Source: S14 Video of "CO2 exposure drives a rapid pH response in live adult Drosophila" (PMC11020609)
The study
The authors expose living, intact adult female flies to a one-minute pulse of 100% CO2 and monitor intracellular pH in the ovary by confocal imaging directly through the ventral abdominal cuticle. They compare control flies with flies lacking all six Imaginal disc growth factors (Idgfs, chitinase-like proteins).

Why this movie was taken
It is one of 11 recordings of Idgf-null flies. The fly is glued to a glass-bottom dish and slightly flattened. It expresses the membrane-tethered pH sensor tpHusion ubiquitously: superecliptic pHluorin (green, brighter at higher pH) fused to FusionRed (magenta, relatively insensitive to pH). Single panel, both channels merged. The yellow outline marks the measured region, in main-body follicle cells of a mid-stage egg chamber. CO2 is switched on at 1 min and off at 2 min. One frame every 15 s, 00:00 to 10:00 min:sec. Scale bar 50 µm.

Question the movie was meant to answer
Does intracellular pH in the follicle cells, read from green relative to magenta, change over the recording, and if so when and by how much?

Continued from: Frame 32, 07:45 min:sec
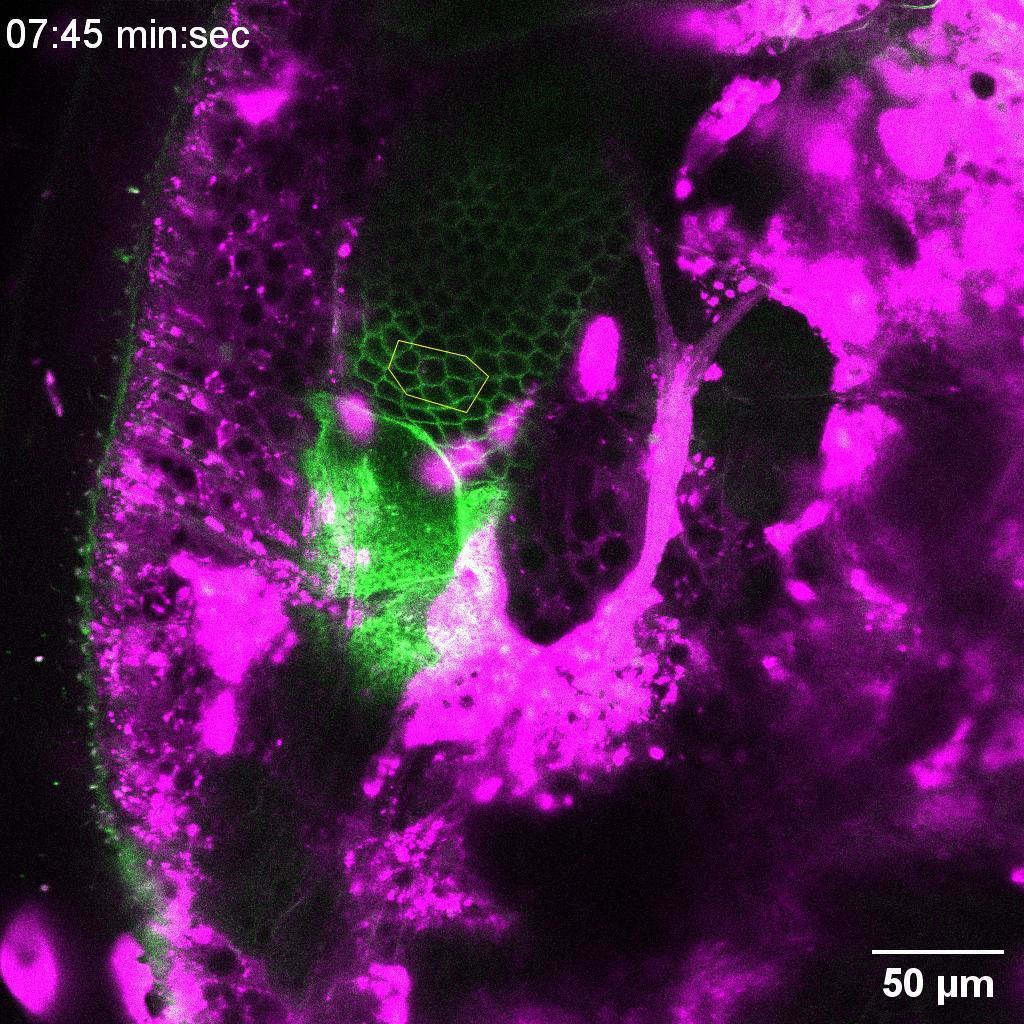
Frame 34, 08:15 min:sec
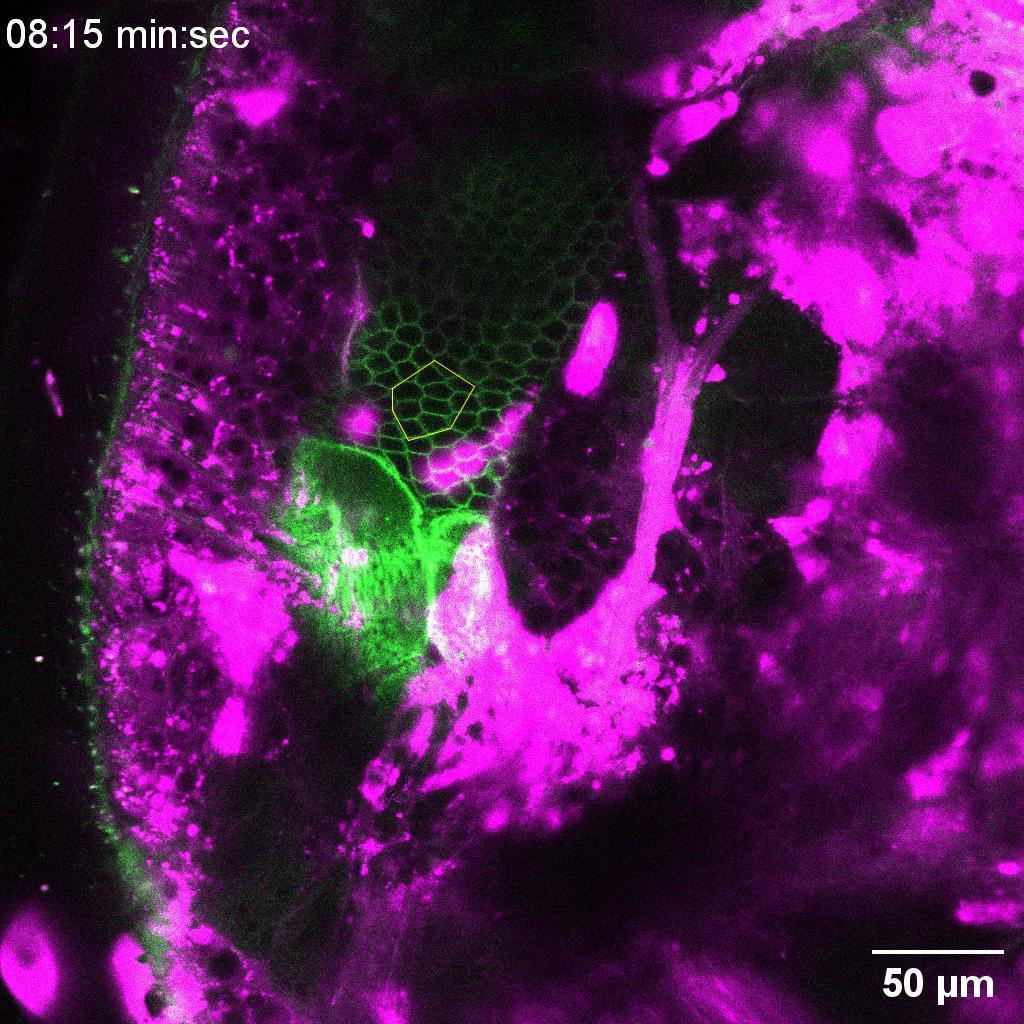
The nurse-cell half keeps withdrawing, and the follicle sheet is relieved of more compression. By 08:00 the inner nurse-cell junction has shifted about 10 µm sideways, and the adjoining nurse cell shows a squared outline. By 08:15 the junction has drawn back a further 10-15 µm and that cell's edge has rounded. Regular parallel streaks now stand out over the nurse cells; they could be muscle fibres of the ovariole sheath or motion during the scan. The FusionRed-rich mass at the base is drawn into oblique strands by 08:15, so the chamber is probably being pulled back through attached tissue.

The newly uncovered follicle cells in the wedge between the nurse cells and the vacuole-filled tissue are small, compact polygons with unbroken borders, again fitting elastic recovery. A FusionRed-rich body that partly overlay the nurse cells now overlies only honeycomb, as expected for a separate layer.

The measured region follows cells nearer the boundary. Their borders remain about twice as bright in pHluorin as in FusionRed, and the slight paleness is within earlier focus-related variation, so cytosolic pH appears stable six minutes after CO2.

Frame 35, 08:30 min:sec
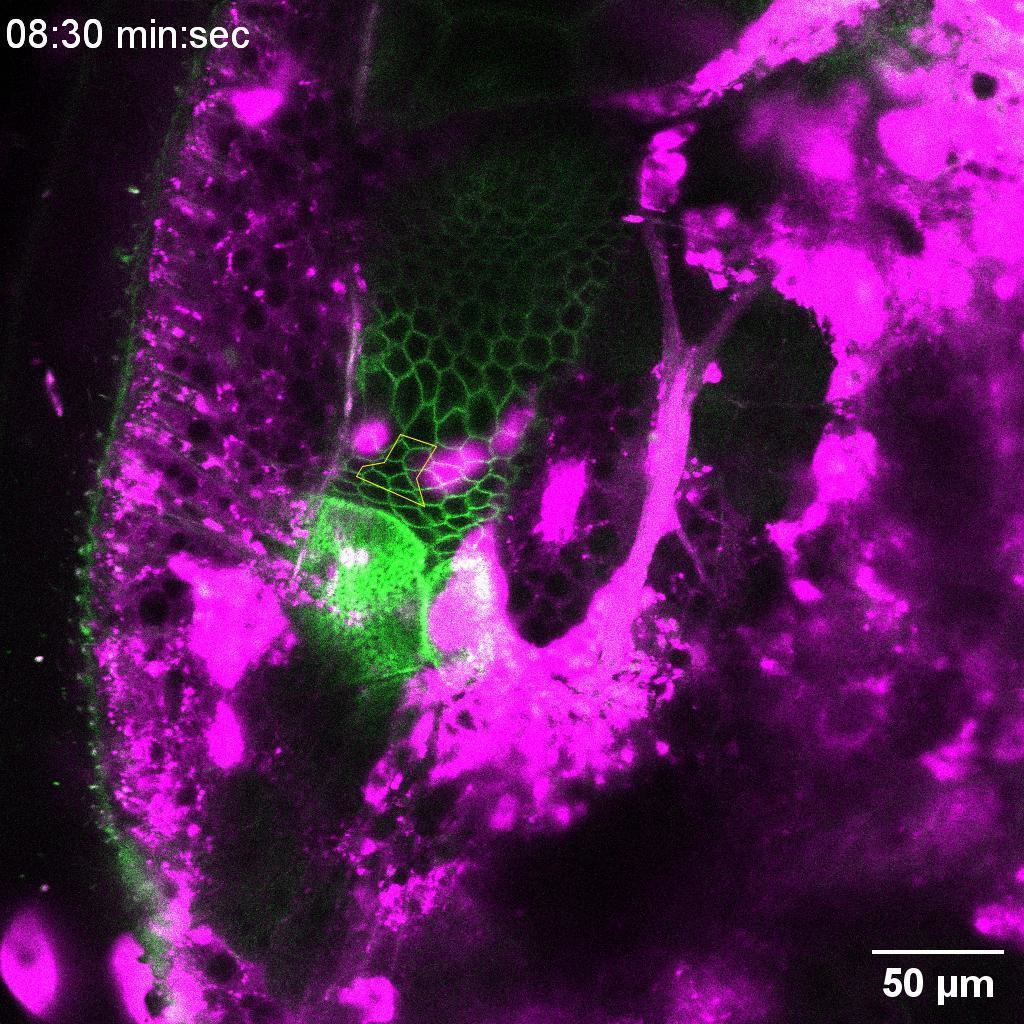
The nurse-cell half eases back by another 10-20 µm, and the follicle sheet redistributes its strain as the compression falls. Cells a few rows from the boundary become large and elongated along the line of retreat, while those beside the nurse cells are small and flattened. The sheet may be stretched as the nurse cells pull back, but movement during the scan could produce the same pattern. All borders remain continuous.

The oblique strands at the base give way to rounded clumps and the parallel streaks to a mottled surface, so some of what I read at 08:15 as pulling and muscle fibres may have been motion. The FusionRed-rich body beside the sheet travels nearly 60 µm in the direction of withdrawal, while those over the sheet barely shift; it is probably loose in the surrounding fluid or weakly attached.

The measured region now follows cells near the boundary. Their borders stay pHluorin-dominated without a rise in FusionRed, so the pH plateau probably persists.

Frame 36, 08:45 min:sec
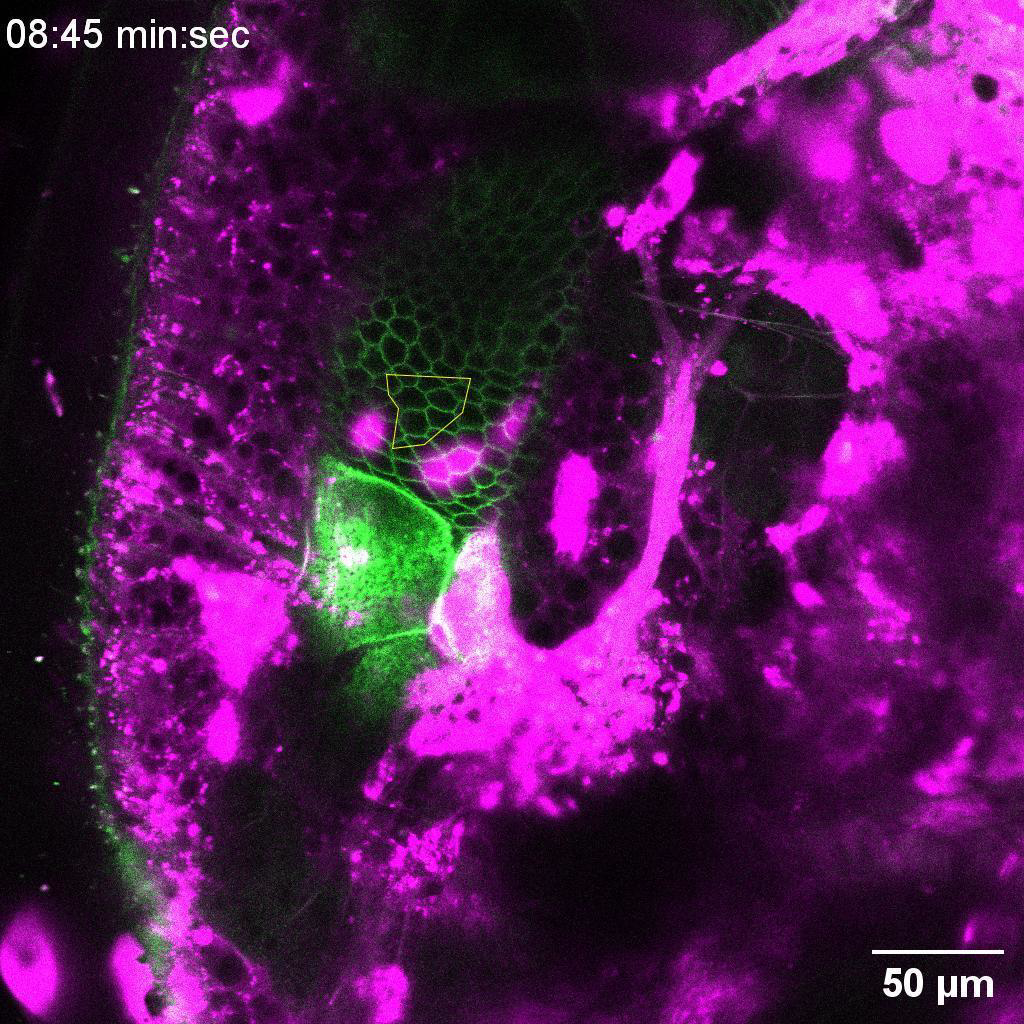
The egg chamber reverses and its nurse-cell half advances again, so the withdrawal since 07:45 was a pause between bouts of what is probably sheath muscle contraction. The front and inner junction advance together by about 10-15 µm, and the near edge straightens toward a corner, as in earlier pushes. Follicle cells at the boundary are covered or squeezed into thin rows, while the large, elongated cells farther back give way to more compact polygons. So quick a loss of elongation fits either elastic recoil once the pull reverses or motion during the 08:30 scan. Borders stay continuous.

In the tissue beyond the branching tube, a faint three-way junction sharpens, probably nurse-cell membranes of another chamber, and fine, nearly parallel branching threads cross over it and the tube. They could be tracheoles or sheath fibres, brought into focus by the shift.

The measured region moves to cells farther from the boundary, whose borders stay pHluorin-dominated with little FusionRed, so cytosolic pH probably remains on its plateau.

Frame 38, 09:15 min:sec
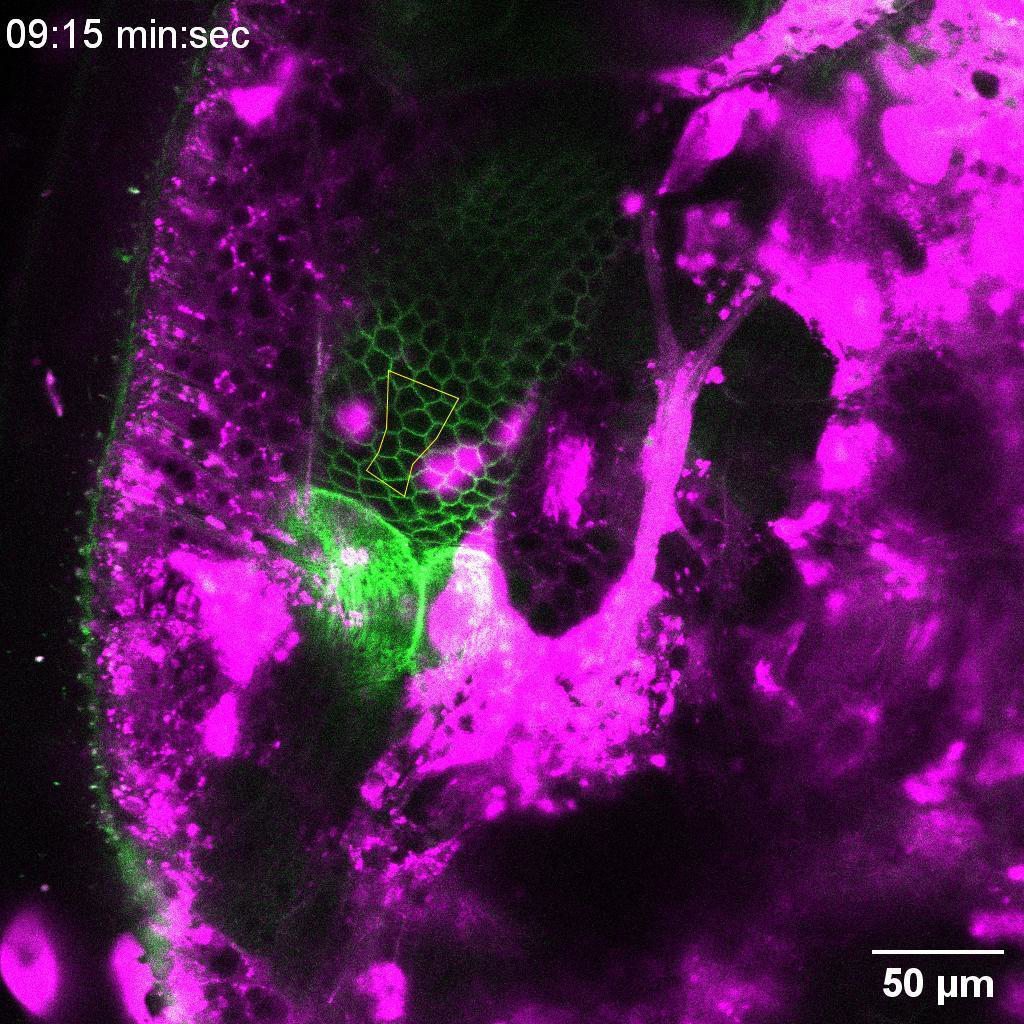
The nurse-cell half slides back again, this time in two modest steps, so the push at 08:45 was brief. Its front and inner junction retreat by roughly 10-15 µm in total, and its straightened edge rounds into a dome. Parallel streaks return over the nurse cells as they withdraw, which could be fibres of the contractile sheath or motion during scanning.

The follicle sheet is unloaded as the nurse cells retreat: rows reappear as a continuous honeycomb, compact a few cells from the boundary and still flattened beside it. The fine threads beyond the branching tube vanish by 09:00 and the three-way junction there fades, so these structures were briefly in focus. Near the branching tube, a FusionRed-rich clump shifts away and tapers into a strand ending near one branch tip, probably attached tissue under tension.

The measured region is redrawn closer to the boundary by 09:15, yet its borders stay at more than twice FusionRed. Cytosolic pH therefore probably remains on its plateau seven minutes after CO2.

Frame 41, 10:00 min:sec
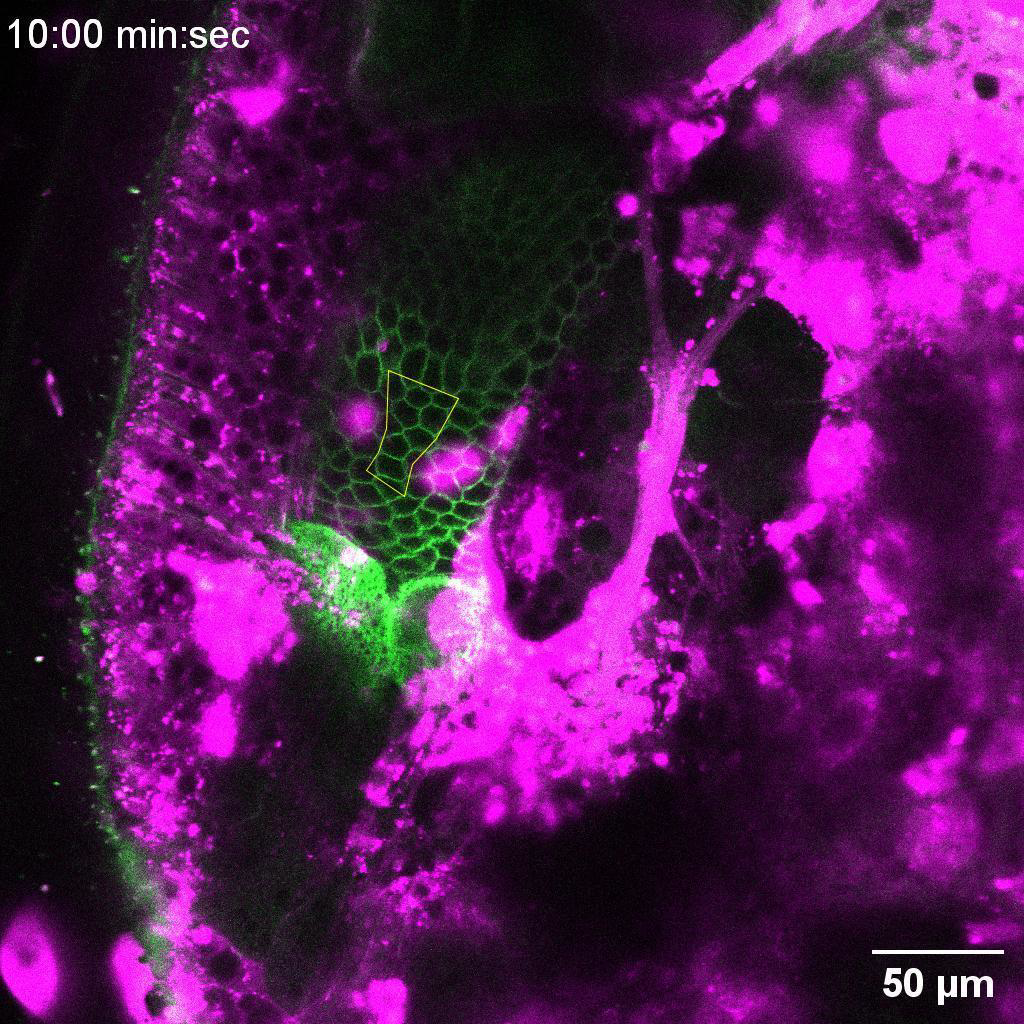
The follicle cells end the recording on the post-CO2 pH plateau, eight minutes after the gas went off. The sheet shifts only slightly beneath an unmoved measured region, so this is a cleaner comparison than most. Borders stay near twice FusionRed (about 2.0-2.2), without a late trend. The cells therefore acidified clearly by 01:15, came near their minimum by 01:45-02:00, and recovered from about 02:15 to 04:45. They end with a somewhat higher ratio than at the start, which suggests a sustained mild alkaline shift but cannot establish one, because position and depth differ. Idgfs are not strictly required for this recovery; its size in pH units needs calibrated ratios.

The nurse-cell half keeps easing back in small steps, its inner junction retreating about 15 µm. The adjoining nurse cell's edge rounds by 09:30, and continuous rows of compact follicle cells fill the freed wedge, again fitting elastic recovery. The FusionRed-rich body over the vacuole-filled tissue slides about 25 µm the same way, mostly after 09:30, probably carried by loose tissue or fluid. The streaks over the nurse cells give way to a finely dotted surface, so whether they were sheath muscle or motion remains unsettled.

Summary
Follicle cells surround the germline as a continuous epithelium. CO2 crosses their membranes and hydrates, releasing protons; buffering, CO2 loss and acid transport can then restore pH. In this Idgf-null fly, pHluorin was 1.4-1.9 times FusionRed through 00:45. A first small drop appeared at 01:00, the frame marked CO2 on; acidification was clear by 01:15 (ratio about 1.0), mostly complete by 01:30 (0.65) and lowest at 01:45-02:00 (0.6). Recovery began by 02:15 (0.7), reached 1.2 at 03:00 and 1.7 at 03:45, and went on to about 2.0 at 04:45, then stayed at about 1.9-2.4 through 10:00. Nurse-cell membranes also recovered, from 02:30 to 03:45. Falling CO2 probably drove much of the recovery; the movie cannot isolate the contribution of acid transporters.

Meanwhile the chamber slid along its own axis, so that its pHluorin-bright nurse-cell half repeatedly pushed forward: before CO2 (00:15-00:45), not during the gas, and again from about 04:00, furthest around 07:15-07:30. Muscle in the ovarian sheaths is the likely cause. Follicle cells at the nurse-cell boundary flattened and regained compact shapes as it withdrew, without visible tears, so the epithelium appears elastic.

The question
Yes: intracellular pH falls reversibly. The pHluorin-to-FusionRed ratio in the outline drops by about 60% or more, from 1.4-1.9 to 0.6, then passes 1.2 at 03:00 and 2.0 at 04:45. FusionRed does not fade in parallel, and the shift spans the visible sheet, so defocus alone is unlikely. The movie answers when clearly, to within its 15 s sampling, but how much only as a displayed ratio: pH units need calibration. The final ratio is higher than the first one by roughly 20-40% in the same places, but the outline follows different cells, so an overshoot is suggested and not proven. One fly cannot show an Idgf effect; control flies in the same study fall and recover in the same way, and the two compared recovered more slowly than this one.

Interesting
1. Sliding of the egg chamber pauses around the pulse and resumes by about 04:00. Motion also drops during CO2 in several other flies of the study, and CO2 stops gut peristalsis in glued flies (PMC7004386), so quieting of muscle is plausible. Ovarian sheaths have their own myogenic rhythm, about 6-12 contractions per minute in isolated tracts (PMC1526757), too fast to count at one frame per 15 s. Moderate confidence. Test with faster imaging, air or nitrogen pulses, and sheath-muscle calcium reporters.

2. The ratio settles above its starting value. This would fit bicarbonate gained, or acid exported, during the load. Low confidence: tilt, depth and FusionRed-rich tissue over the first outline could raise it, and the extent varies among flies, including controls. Test with calibrated ratios in tracked cells, longer pulses, and Na+/H+ exchanger or bicarbonate-transporter knockdown.

3. The epithelium repeatedly recovers its shape within about 15 s of release, including at 05:45 and 07:45. Rapid recovery is well supported, though scan motion distorts some shapes. Cortical tension, basement membrane or pressure from the germline could provide it. Such squeezing might also help move or shape eggs, which is speculation. Test with faster 3D imaging, collagenase or myosin inhibition in isolated ovaries, and silencing of sheath muscle in live flies.

